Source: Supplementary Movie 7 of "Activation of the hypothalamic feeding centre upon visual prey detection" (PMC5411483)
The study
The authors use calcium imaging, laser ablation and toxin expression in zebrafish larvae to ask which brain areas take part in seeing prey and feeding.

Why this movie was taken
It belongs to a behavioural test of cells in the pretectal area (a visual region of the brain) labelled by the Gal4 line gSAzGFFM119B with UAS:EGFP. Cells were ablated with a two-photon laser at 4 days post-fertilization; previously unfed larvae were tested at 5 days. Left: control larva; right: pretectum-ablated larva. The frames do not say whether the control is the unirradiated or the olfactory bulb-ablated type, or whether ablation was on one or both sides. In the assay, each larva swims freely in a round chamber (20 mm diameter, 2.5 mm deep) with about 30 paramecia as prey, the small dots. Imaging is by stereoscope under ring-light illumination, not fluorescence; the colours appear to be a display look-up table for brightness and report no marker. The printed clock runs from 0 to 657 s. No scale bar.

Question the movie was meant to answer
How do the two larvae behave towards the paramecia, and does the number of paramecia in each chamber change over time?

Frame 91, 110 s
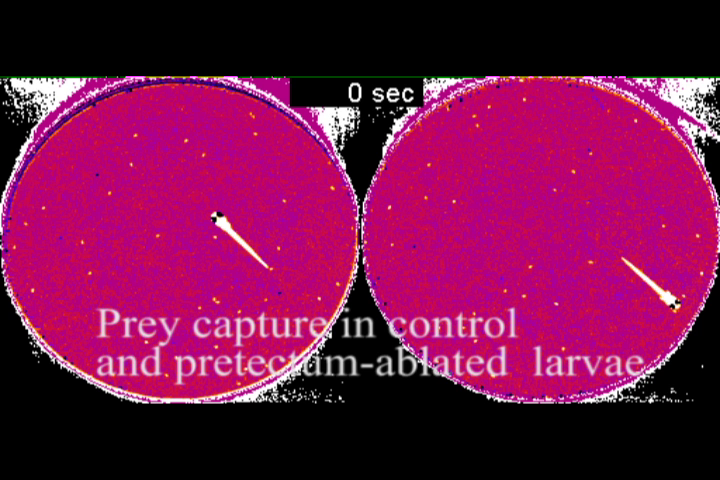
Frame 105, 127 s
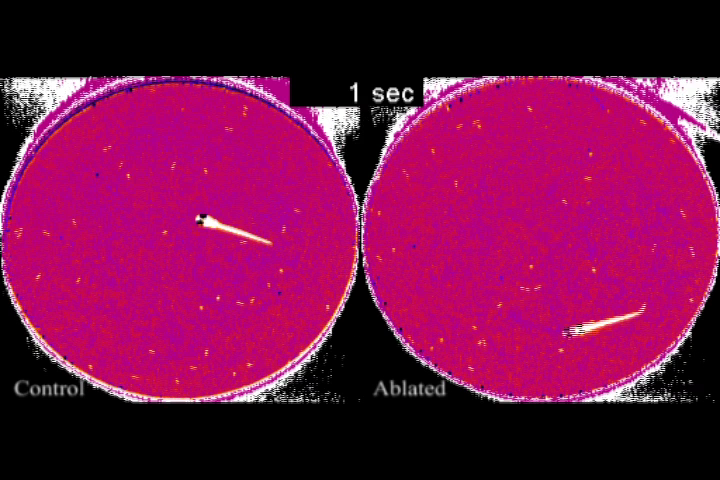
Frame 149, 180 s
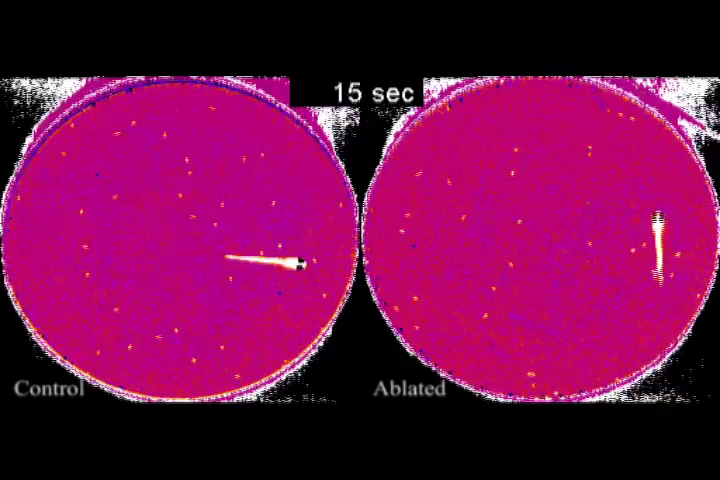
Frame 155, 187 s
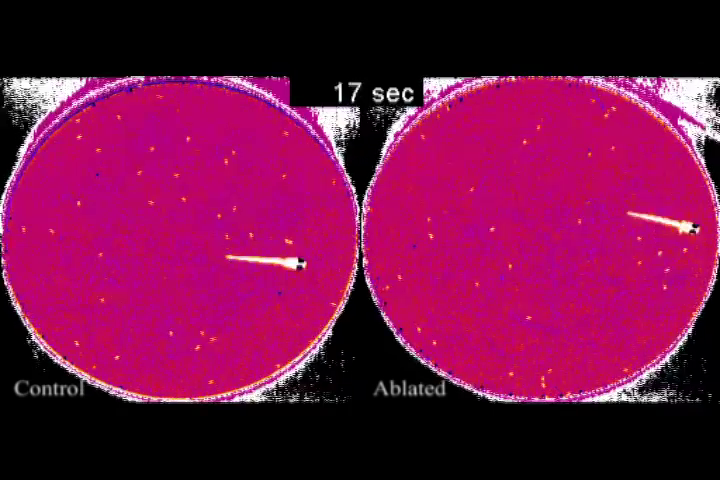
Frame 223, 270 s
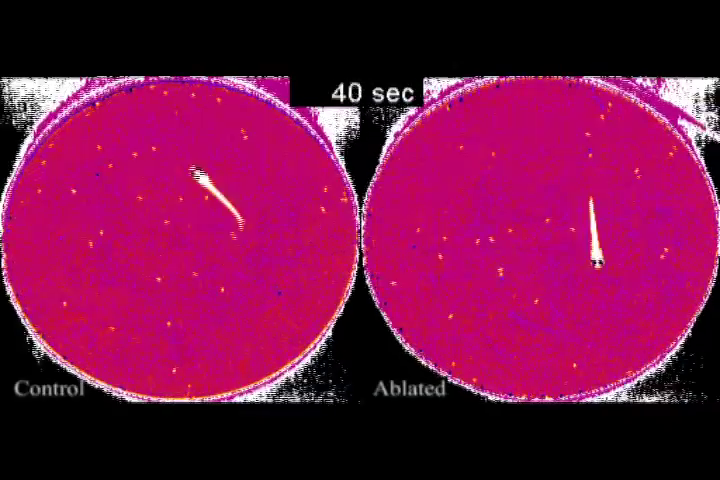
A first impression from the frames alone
Prey fall by more than half with the control larva but hardly at all with the pretectum-ablated larva. Both chambers start with about 30 dots. At 657 s roughly 10 to 15 remain with the control and about 30 with the ablated larva (seen). Prey survival in the ablated chamber argues against paramecia simply dying. Retinal input to the pretectum is known to take part in prey recognition, so lost conversion of prey sight into capture is the likeliest reading (inference). This is the effect the assay was built to detect, in one pair, with most feeding unseen.

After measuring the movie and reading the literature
Fish with pretectum lesion leave prey uneaten
In the one pair of larvae shown, about half or more of the paramecia had gone from the control's dish after 657 s, while the dish of the larva with laser-ablated pretectal cells held about as many as at the start, which is the effect the authors already measured in groups.

Zebrafish larvae hunt paramecia by sight, so the number of paramecia left in a dish measures feeding. The claim is that the control larva's dish loses more than half its prey and the ablated larva's dish hardly any.

The limits come first. This is one control and one ablated larva, with one still at each end. The interval from 130 to 657 s is not shown, I verified no strike or eye convergence, and there is no fish-free dish. Strictly 'more than half' held in 9 of 20 counting settings; the control's loss ranged from 39 to 57%. The two-dish Fisher test gave p 0.02 to 0.2 at usable thresholds.

Within those limits the observation holds. With one mask for both stills, control spots fell from 22-23 to 10 and ablated spots went from 19-20 to 21-27; the ablated count fell in 0 of 20 settings. Over the whole chamber, 10 spots remained with the control and 36, some of them speckle, with the ablated larva. In none of 65 sampled moving frames was the control count as low as at the end, whereas the ablated end count lay inside its moving range. Spot contrast was similar at both ends. No fall was seen in the first 130 s.

What is seen is different prey survival. That the control ate the missing prey, and why the ablated larva did not, is inferred, mostly from the paper. Mean displacement was similar (1.86 and 1.75 nominal mm per second), but the ablated larva made fewer long moves (9% against 20%); group speeds in the paper were equal. Optokinetic response was intact, and olfactory bulb-ablated larvae fed normally.

The mechanism needs narrowing. Retinal input to AF7 matters for hunting, but the authors report that the 119B cells lie ventral to AF-7 and are not a major direct retinal target. Prey counts cannot separate recognition from drive, although toxin in the hypothalamic lobe reduced feeding without a significant fall in eye convergence, unlike pretectal ablation.

The finding is already in the source paper. The Results cite this movie for it, and Figure 2m plots it with 8 to 11 larvae per group. Figure 3 concerns calcium activity. A later study found reduced consumption after ablating another pretectal population. The two other movies opened hold no feeding assay. The result is real in this pair, expected, and already reported.

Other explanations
1. Weaker swimming (about 5%): mixed evidence. Against: mean displacement per roughly 1 s 1.86 control, 1.75 ablated, nominal mm, 0-130 s only; equal group speeds in Supp Fig 9f. For: steps over 3 mm were 20% in control and 9% in ablated, and a cruder path gave 3.5 against 1.75 mm/s, inflated by tracking jitter. After 130 s untested. 2. Blindness or general laser damage (about 5%): optokinetic response intact; olfactory bulb-ablated larvae feed. 3. Control prey dead or at the rim (about 4%): loss shrinks to 39-45% at the widest rim limit but does not vanish; no fish-free dish. 4. Display or chance placement (about 2%): contrast kept; 0 of 65 moving frames as low as the end. 5. Lost feeding drive rather than lost recognition: prey counts cannot separate these. Against drive alone: toxin in the hypothalamic lobe reduced feeding with no significant fall in eye convergence (Fig 1f, Supp Fig 5b), unlike pretectal ablation. Percentages overlap.

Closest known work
PMC5411483 (source, opened): same experiment, same result, in groups; nothing is left as new. PMC4281881 (opened, Semmelhack 2014): AF7 ablation cut prey capture time to 40% with AF9 control; target is retinal axons, and bouts are scored, not prey left. PMC6783268 (opened, 2019): ablation of KalTA4u508 pretectal cells (N=14) reduced paramecium consumption and hunt initiation with no change in swim speed; different cell population, 6-7 dpf.

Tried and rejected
First spot counter picked up title letters and rim beads (about 100 spots); replaced by masked local-contrast counts. Thresholds 8-10 count background speckle and create a false rise in the ablated dish (up to 103). Per-frame swim path was unreliable. A decline within 0-130 s was sought and not found; the scatter would hide the loss of a few prey. Earlier wording that the control lost half or more at every setting was wrong and has been corrected.

